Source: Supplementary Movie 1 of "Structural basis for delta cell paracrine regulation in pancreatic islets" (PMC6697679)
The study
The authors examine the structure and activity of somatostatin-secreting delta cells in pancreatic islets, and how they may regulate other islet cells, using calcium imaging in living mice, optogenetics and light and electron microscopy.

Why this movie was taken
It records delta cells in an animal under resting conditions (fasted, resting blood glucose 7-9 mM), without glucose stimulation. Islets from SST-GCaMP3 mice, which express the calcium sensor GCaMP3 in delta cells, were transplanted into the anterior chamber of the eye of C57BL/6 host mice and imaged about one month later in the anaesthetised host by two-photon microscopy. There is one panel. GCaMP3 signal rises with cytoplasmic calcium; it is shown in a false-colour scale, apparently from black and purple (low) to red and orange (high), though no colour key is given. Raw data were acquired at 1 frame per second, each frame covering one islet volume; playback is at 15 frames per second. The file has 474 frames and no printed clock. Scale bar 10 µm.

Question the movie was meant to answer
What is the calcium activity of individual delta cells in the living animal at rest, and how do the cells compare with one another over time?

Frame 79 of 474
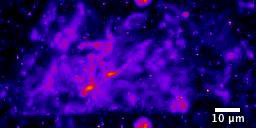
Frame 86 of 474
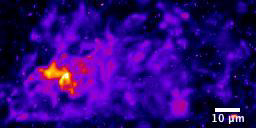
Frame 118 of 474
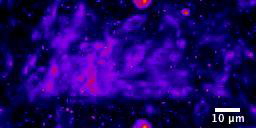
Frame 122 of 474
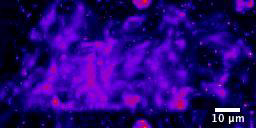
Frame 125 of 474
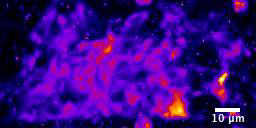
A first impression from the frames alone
Long, flickering calcium in a process-like pair of streaks, without a regular cell-body burst. Most sites here are clearly raised for only 1-2 s, but the notes record these streaks as active for about 10 s at a time (near 70-79, 166-179, 244-256), and they return at 474. The contact frames show the same thin collinear shapes at 79, 175, 176, 255 and 474. The stronger member changes: the lower one is stronger at 175, the upper is comparable a second later, and at 433 a spot at the lower position is raised while the upper is weak. No compact body lights consistently with them. This looks like a second activity mode, sustained and local to a process, perhaps from store release or local input, rather than an electrical burst filling the cell. From other work, delta processes can release somatostatin, so a prolonged local rise could matter. A process drifting slowly into focus is the main alternative.

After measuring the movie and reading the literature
Long calcium bursts in one thin delta-cell structure
In a resting islet where nearly every delta-cell site flashes for one to seven seconds, one thin two-part strand stayed lit and flickering for about 13 to 20 seconds on three occasions, with no cell body seen lighting up alongside it.

Three tests the mechanism needs, a calcium-insensitive channel, the raw z-planes and drug block, cannot be run on this movie. What follows is one strand in one islet.

Delta-cell sites here mostly flash briefly. With one detector at 74 automatically chosen sites, 90% of 599 events lasted three seconds or less. Under four detector settings, only 1 of 74 sites ever had an event of 10 s or more: the upper streak, three times. The automatic picker missed the lower streak because a U-shaped cell overlaps it; placed there by hand, the detector gives 15, 18 and 19 s. Half-maximum durations are 13-20 s, longer than the reader's 'about 10 s'. A fourth rise is cut off at the end. The gaps, about 98, 80 and over 200 s, are not a rhythm.

The streaks behave largely as one structure: correlation 0.78 at zero lag, a dim gap and a faint tail that rise with them, and a fixed position. A width of 1.6-2.0 um suits a process or a slender cell.

Motion does not explain the episodes: frames with the same registration offset show strong streaks inside them and almost none outside. A weak correlation of the lower streak with border position means motion may add flicker.

No other structure rises in all 3 complete episodes beyond chance. The resting image never reaches the strand's brightness, so an equally bright body could not be hidden in the field. A dim one could, as could one outside the volume.

Two parts of the reading need correcting. Five isolated lower flashes belong to the U-shaped cell, and frame 433 is ambiguous, so independence of the streaks is not shown. The contrast with an electrical burst is unsupported: frame-to-frame jumps of 12-26 units, against 5-7 expected at a somewhat dimmer background, look like short spikes adding up. That is inference.

Movie 2 has no matching strand; two body regions show 30-45 s clusters after glucose, so long activity is not peculiar to processes.

The nearest known work is the source paper. It shows filopodial spikes independent of the soma and a slow minority of cells that also have resting peaks. Its filopodial examples are brief, and Movie 1 is cited only for fast spiking. What is left as new is the recurring 13-20 s resting episode in a thin strand, not found there or in the papers searched. It may be one of the paper's slow cells. The deciding test is to trace the strand to its soma in the raw z-stack.

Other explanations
The first two differ from the best explanation in only one respect each, so the percentages overlap.
1. A whole slender cell of the paper's 'slow' class, seen at rest: 40%. For: rare (13 slow, 217 spiking), and slow cells do have resting peaks (175 basal peaks counted, Supplementary Fig. 1). Against: the Fig. 1b example responds to glucose over minutes; its resting event durations are not given, so this cannot be settled.
2. Store release or local input confined to a process, not electrical: 15%. For: delta cells amplify calcium from stores (PMC12109991, PMC6329806). Against: nothing here tests it; strong second-to-second flicker is not what a smooth slow release predicts.
3. Drift into focus or a registration fault: 4%. Against: the signal is absent at the same offset outside episodes, background and position unchanged, nothing else brightens in 3 of 3 episodes beyond chance. For: the lower streak correlates weakly with border position within episodes (rho -0.35, p = 0.005; upper -0.20, p = 0.12), so motion may add to the flicker.
4. Overlap of unrelated cells: true for 5 isolated lower spikes; about 2% for the long episodes, whose shape is constant and different.
5. A non-delta cell expressing the sensor off target: 5%; no identity stain is shown.

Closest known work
Nearest: PMC6697679 (opened, source). Same: the preparation, independent filopodial calcium spikes, a slow minority active at rest. Left as new: recurring 13-20 s resting episodes in one thin strand, with no equally bright body, in 1 islet.
PMC6329806 (opened by passages): about half of delta cells in isolated SST-GCaMP3 islets at 4 mM glucose show spontaneous calcium oscillations, raised by insulin, partly by store release. Differs: isolated islets, no process-level signal in the passages read; traces not viewed, so their durations are not compared.
PMC7909827 (opened by passages, review): projections of 2-27 um are release-competent; store release can be independent of electrical activity. No local long events in the passages read.
PMC12109991 (opened by passages, review): ryanodine-receptor amplification in mouse delta cells; mechanism only.
PMC9007585 (opened by passages): zebrafish delta cells in vivo, a subset coupled to nerves; cell-level only in the passages read.
Eight searches returned no paper whose title or opening described prolonged calcium episodes in a delta-cell process. Key delta-cell store-release papers (Denwood 2019, Vergari 2020) did not come up and were read only as cited by PMC12109991.

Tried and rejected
First registration-border measure crashed; replaced by a per-frame threshold. Focus drift and misregistration: rejected as the cause of the episodes. Independent switching between streaks: 5 isolated lower spikes traced to an overlapping U-shaped cell; differenced within-episode correlation -0.22, 0.43, 0.37, so flicker is partly shared and no alternation is claimed. Partner or soma elsewhere: 74-site test, next best difference 5.3 units against 32, uncorrected p 0.009; pixel search over 3 of 3 episodes found nothing beyond chance outside the strand, and recovered the strand itself at 53 units. A 36 s event in Movie 2: moving-edge artefact. Regular rhythm: rejected, third gap over 200 s.

